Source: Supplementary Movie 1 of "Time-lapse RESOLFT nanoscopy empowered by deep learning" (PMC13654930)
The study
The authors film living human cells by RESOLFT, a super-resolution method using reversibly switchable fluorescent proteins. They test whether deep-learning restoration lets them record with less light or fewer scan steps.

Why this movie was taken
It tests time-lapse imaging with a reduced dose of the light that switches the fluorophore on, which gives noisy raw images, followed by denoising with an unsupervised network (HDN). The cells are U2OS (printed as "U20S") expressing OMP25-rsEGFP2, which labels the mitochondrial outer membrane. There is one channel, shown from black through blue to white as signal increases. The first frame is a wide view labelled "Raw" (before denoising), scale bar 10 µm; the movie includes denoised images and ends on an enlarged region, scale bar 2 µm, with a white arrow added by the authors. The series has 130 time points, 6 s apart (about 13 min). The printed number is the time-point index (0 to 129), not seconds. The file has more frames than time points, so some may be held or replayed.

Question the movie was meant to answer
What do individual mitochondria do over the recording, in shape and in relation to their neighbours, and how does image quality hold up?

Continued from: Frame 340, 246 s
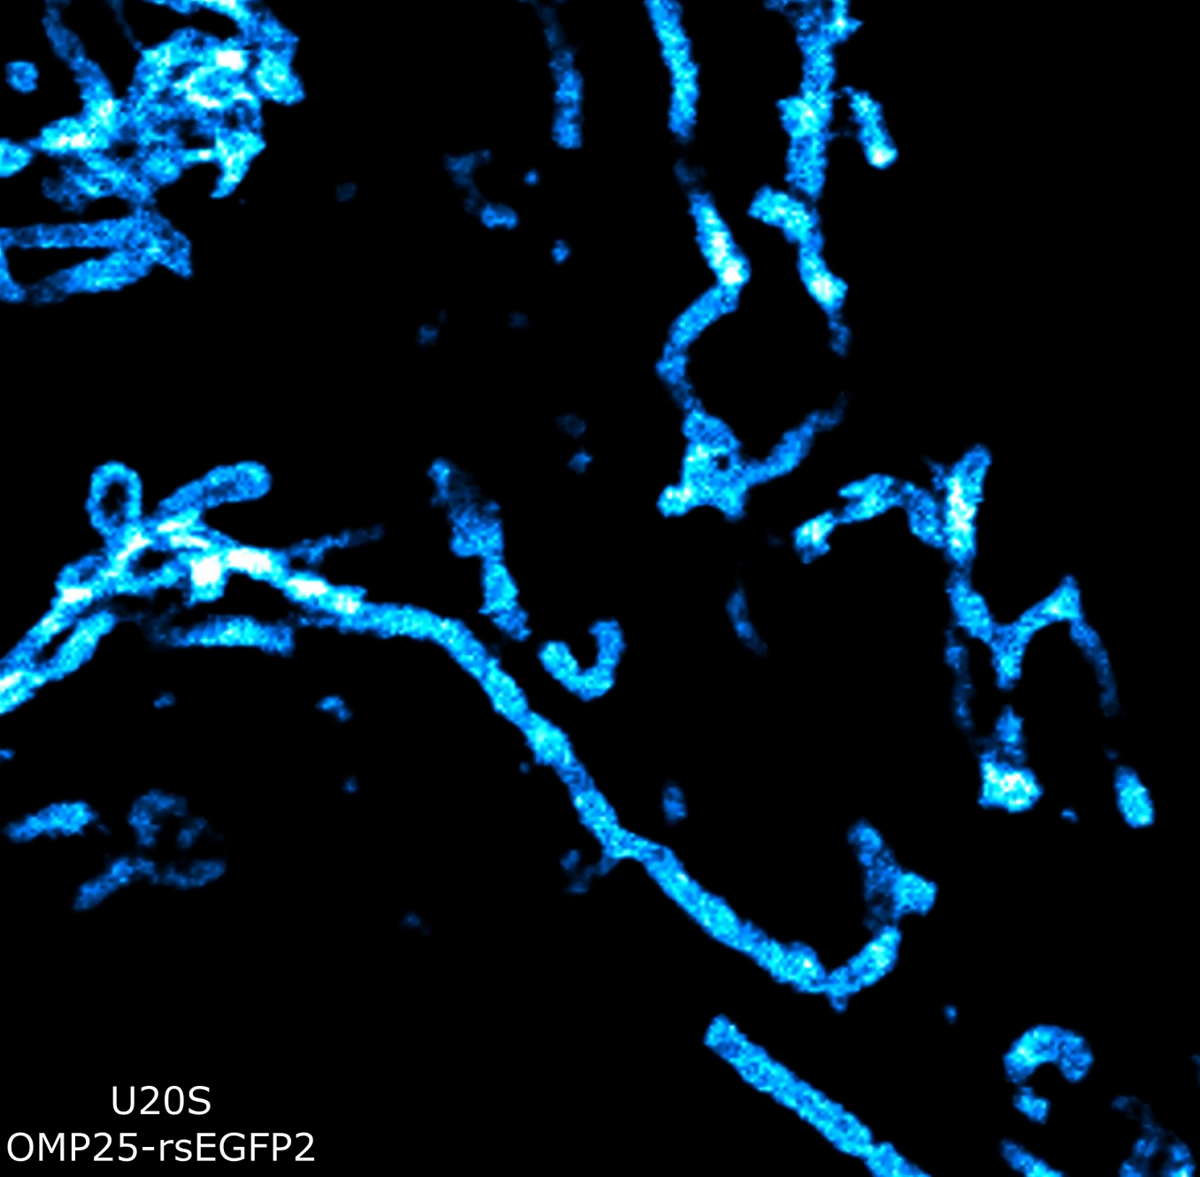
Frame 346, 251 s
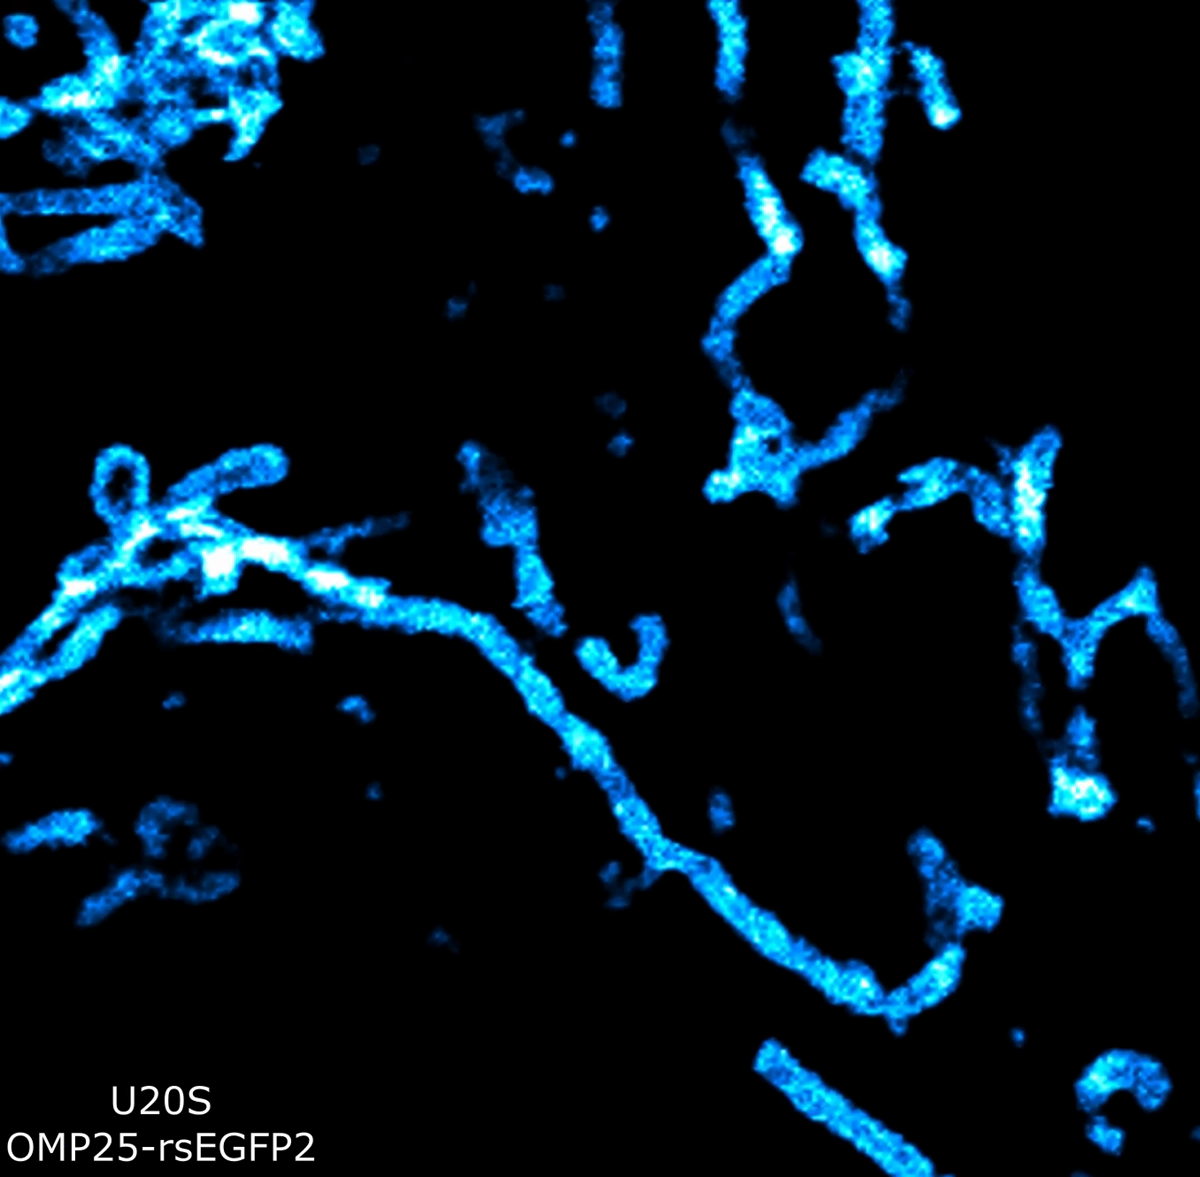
The mitochondria are still held at the same instant: every branch, gap and loop keeps its form as the view tightens, so the loop at the nuclear rim has neither uncurled nor relaxed, and the choice between a bent tubule and a swollen end stays open.

The magnified view does bear on the open ring. The star-shaped mitochondrion's long arm and the neighbouring rod both thin and dim as they approach each other, whereas the straight rod farther along the nuclear rim stops bluntly at nearly full brightness, as expected for a real end lying in focus. The tapering tips may be narrow membrane extensions, or tubules tilting out of the focal plane. If they tilt, the two mitochondria could already touch above or below this plane, so my description of them as stopping short holds only for what is in focus. If the gap later fills, that alone would not prove new contact or fusion.

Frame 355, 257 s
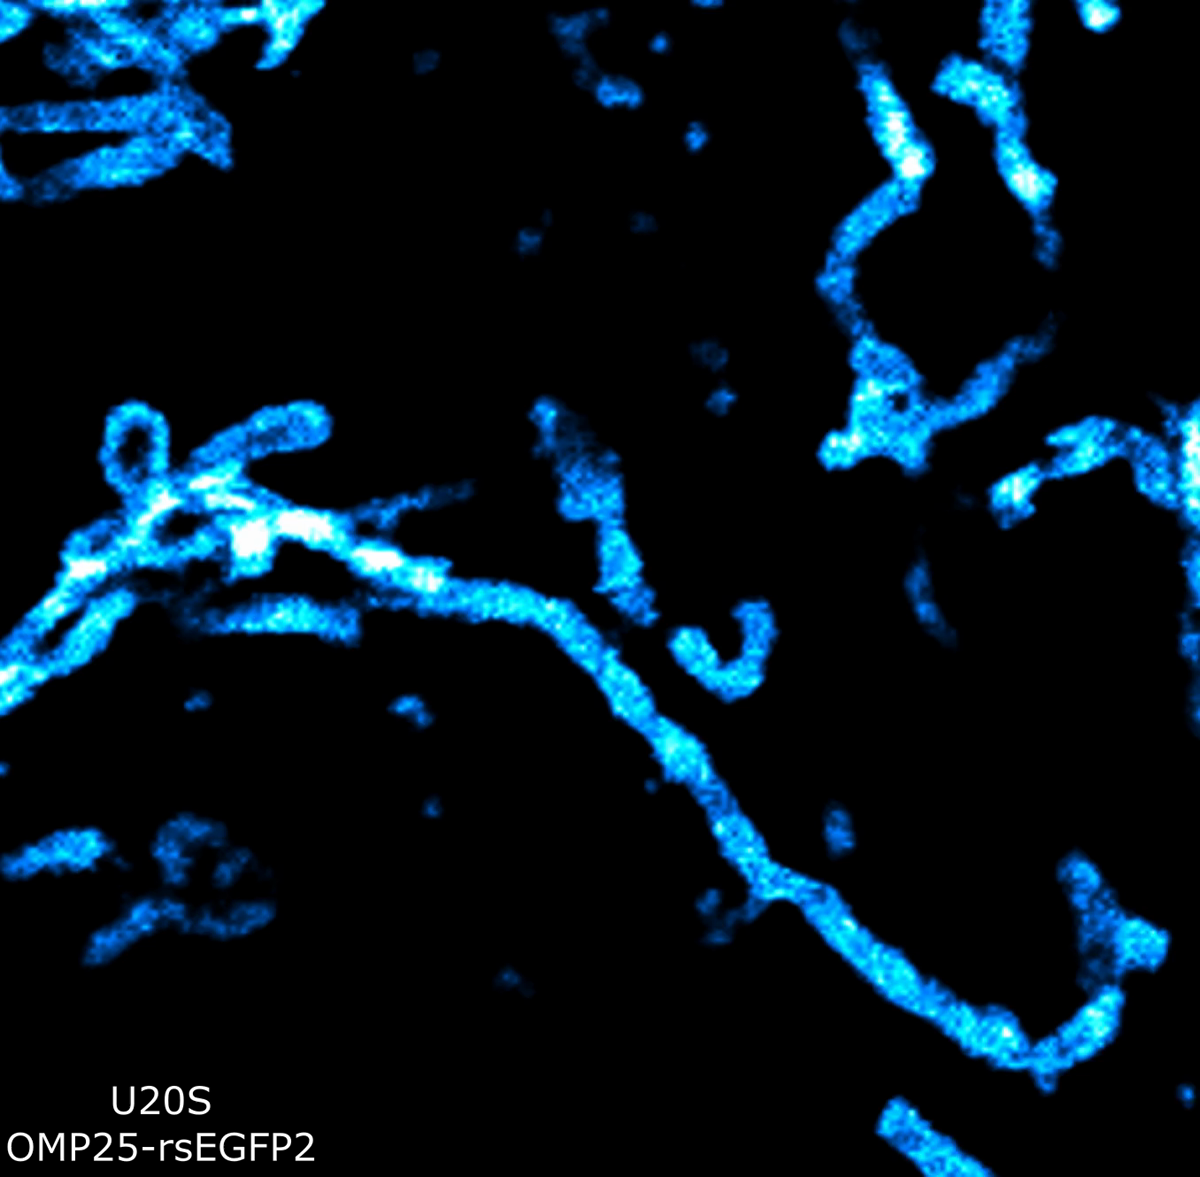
The mitochondria are still held at the same instant: the open ring beside the star-shaped mitochondrion, the hook's separation from the long rod above it, and the nuclear-rim cluster all keep their form while the view enlarges. This interval therefore adds no evidence about transport, fusion or fission.

The closer view does give the nuclear-rim loop a useful neighbour for comparison. The blunt finger beside it shows two outer-membrane edges joined around a rounded tip, with a dimmer core, as expected for an ordinary closed mitochondrial end seen in section. The loop has a similar closed outline, but it is somewhat wider and its centre is much darker. This leans modestly toward a single rounded, slightly swollen end, because a wider interior would separate the two labelled membranes more completely. A thin tubule bent back on itself is still possible, and only its behaviour once time resumes can decide.

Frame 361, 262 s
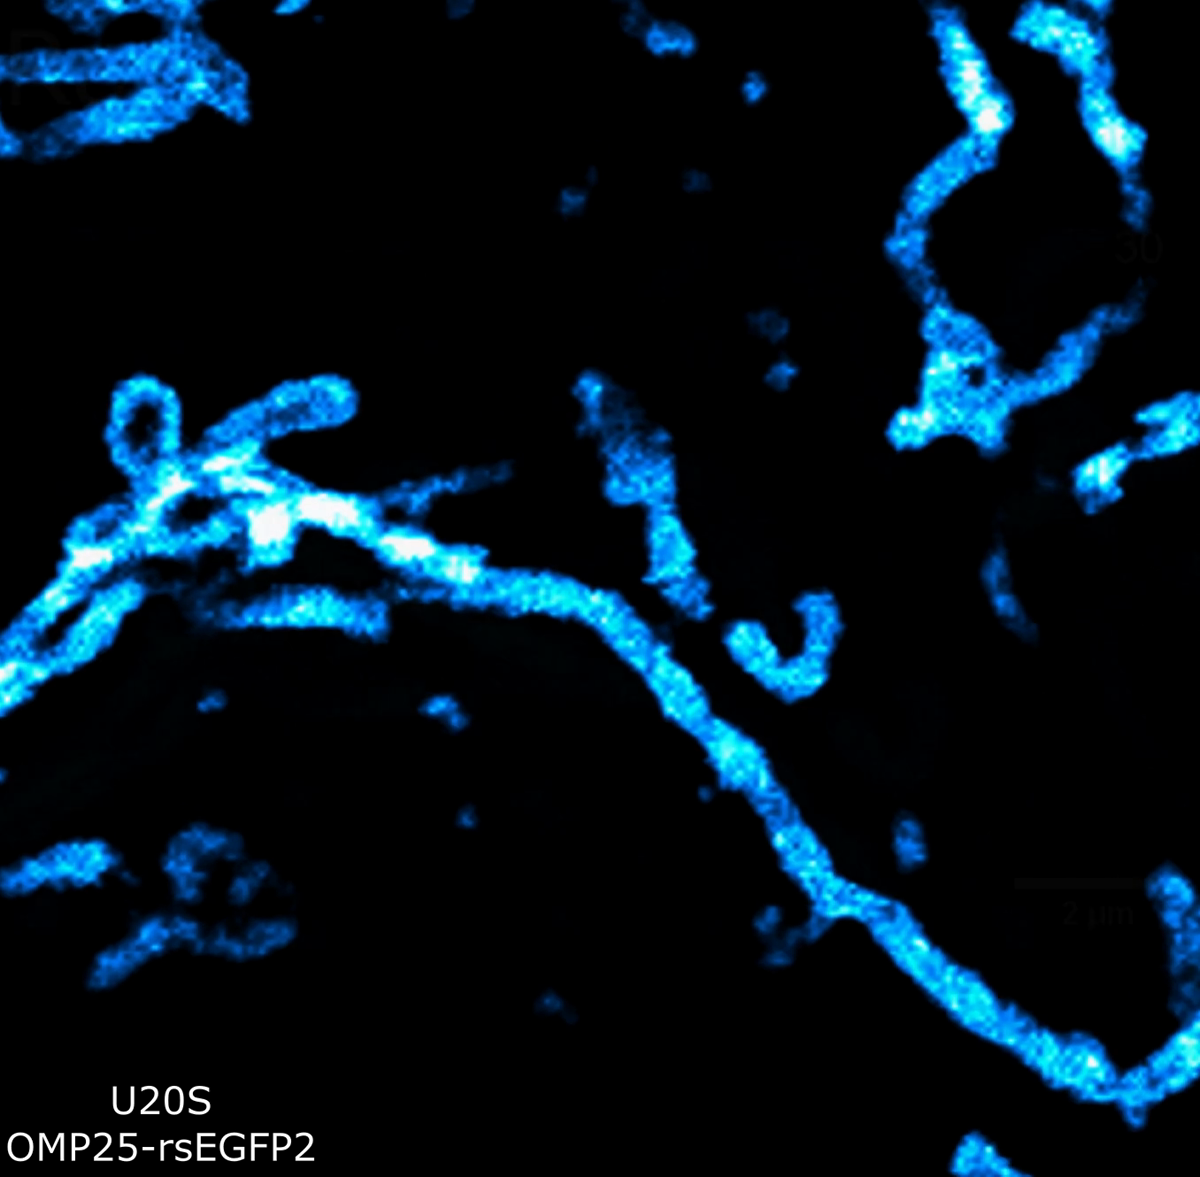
The mitochondria still do nothing new: tubules, loops and gaps keep their relations as the view enlarges, and a time-point label of 30 is just fading in, so this is the moment already described. Faint shapes emerging in empty areas belong to that fade and are not new mitochondria.

Magnification does sharpen the hook above the star-shaped mitochondrion. Its outer-membrane signal runs unbroken around a sharp kink that it has had since the start, so the bright stretch above the kink is part of the hook and not the separate long rod. The doubtful gap to that rod lies higher, now outside the view, and stays unresolved. The hook's lower end meets the star through a narrow, dimmer neck, which could be a true junction or close contact.

The long mitochondrion along the nuclear rim runs without a break but alternates between wider and narrower stretches, and a faint side projection leaves it at a bend. In other cells such narrowings can mark ER contacts where DRP1 assembles, yet most never divide, and twisting or a change of focal depth would look similar. The projection may be a small branch or a separate neighbour touching it.

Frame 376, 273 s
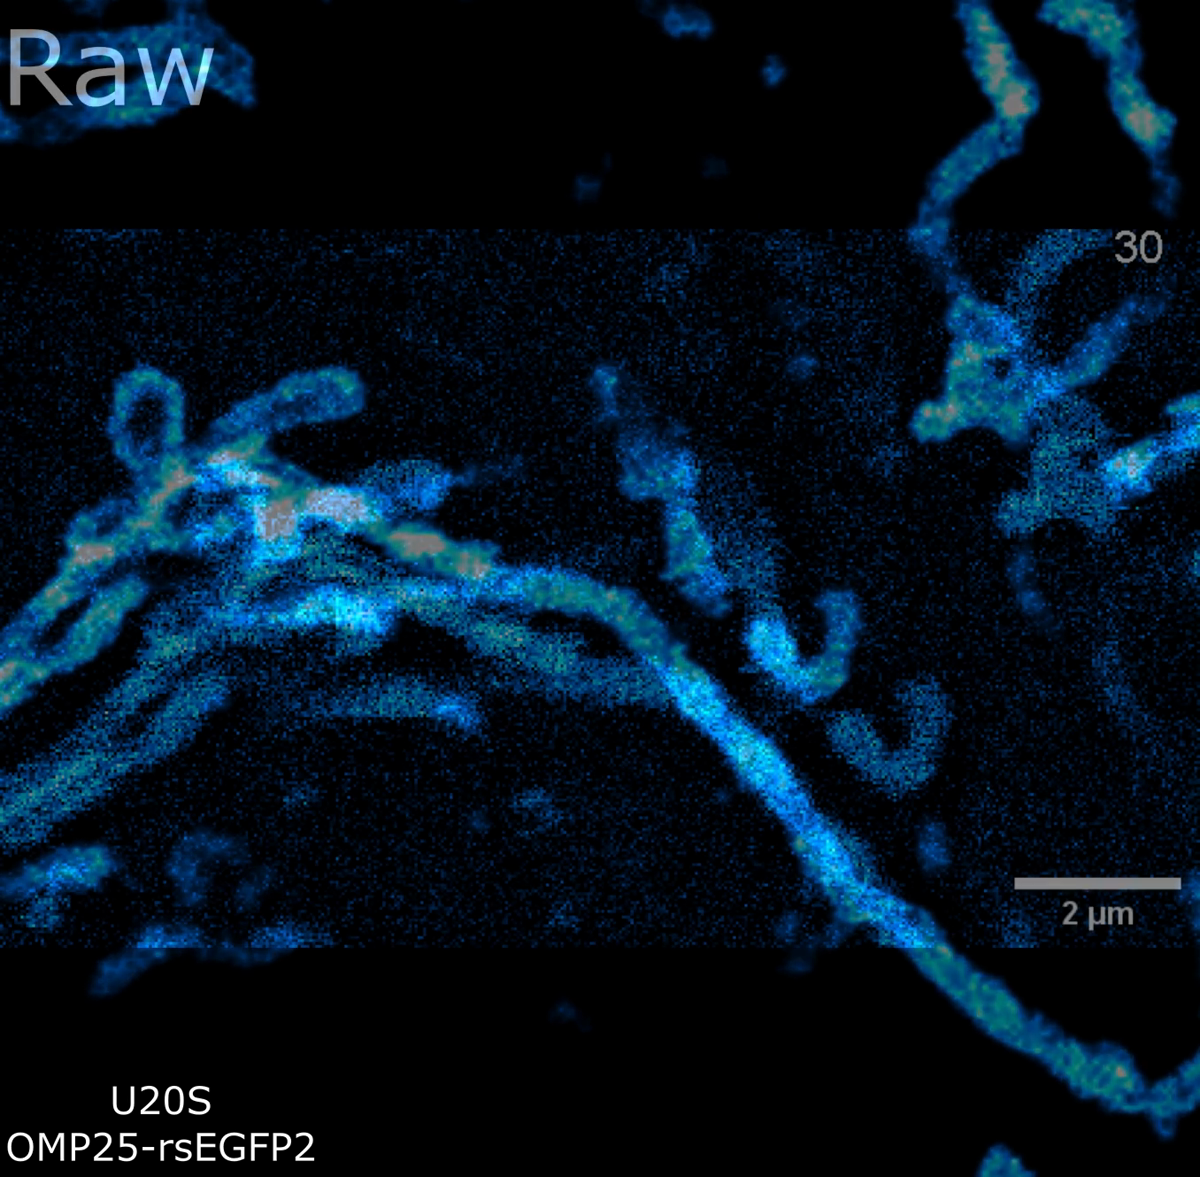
The mitochondria have not divided, multiplied or moved here: the raw view of time point 30 is fading in over its denoised counterpart, slightly out of register. The second hook, second star-shaped mitochondrion and second nuclear-rim bundle all sit at about the same offset from the first, so they are the same organelles shown twice. Even the star's apparent new contact with neighbours below it comes from this overlap.

The new 2 µm scale bar does give sizes, provided both layers share nearly the same magnification, as the matching hooks suggest. The long nuclear-rim mitochondrion is about 0.5 µm wide. The small loop is roughly 0.8 µm across, but its wall is only about 0.3 µm thick, thinner than a typical tubule here. That again leans toward a rounded, somewhat swollen end outlined by labelled outer membrane, although an unusually thin bent tubule remains possible.

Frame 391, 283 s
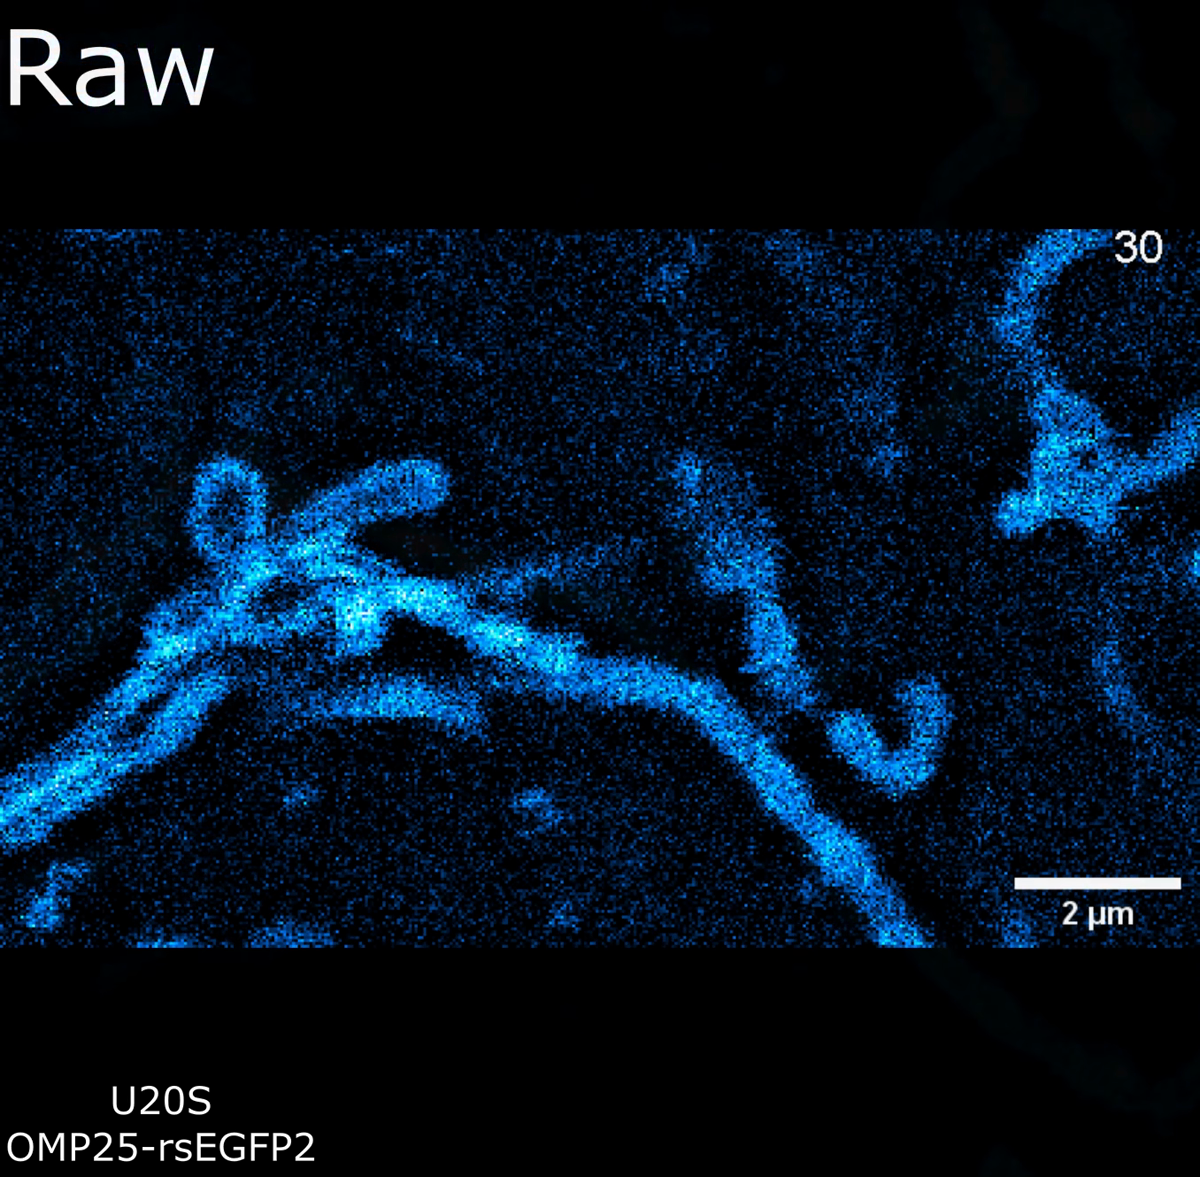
The mitochondria do nothing new in this interval: the denoised layer fades out and leaves raw time point 30 alone, so the doubled hook, star and nuclear-rim bundle each resolve into one organelle.

The raw view tests whether denoising created the features I have relied on. The nuclear-rim loop keeps its closed outer-membrane outline and dark centre, about 0.9 by 1.2 µm, and the star-shaped mitochondrion keeps the small unlabelled hole at its hub, so neither is a product of the network. The loop could still be either a rounded end or a bent tubule. The rod above the hook has stepped edges here too, which fits movement during the scan, and only weak signal separates the two, so their connection stays unresolved.

A faint process roughly 2 µm long leaves the nuclear-rim cluster toward that rod. It is probably a narrow mitochondrial extension or a tubule lying out of focus; if it lengthens over later time points, that would favour pulling by motors.

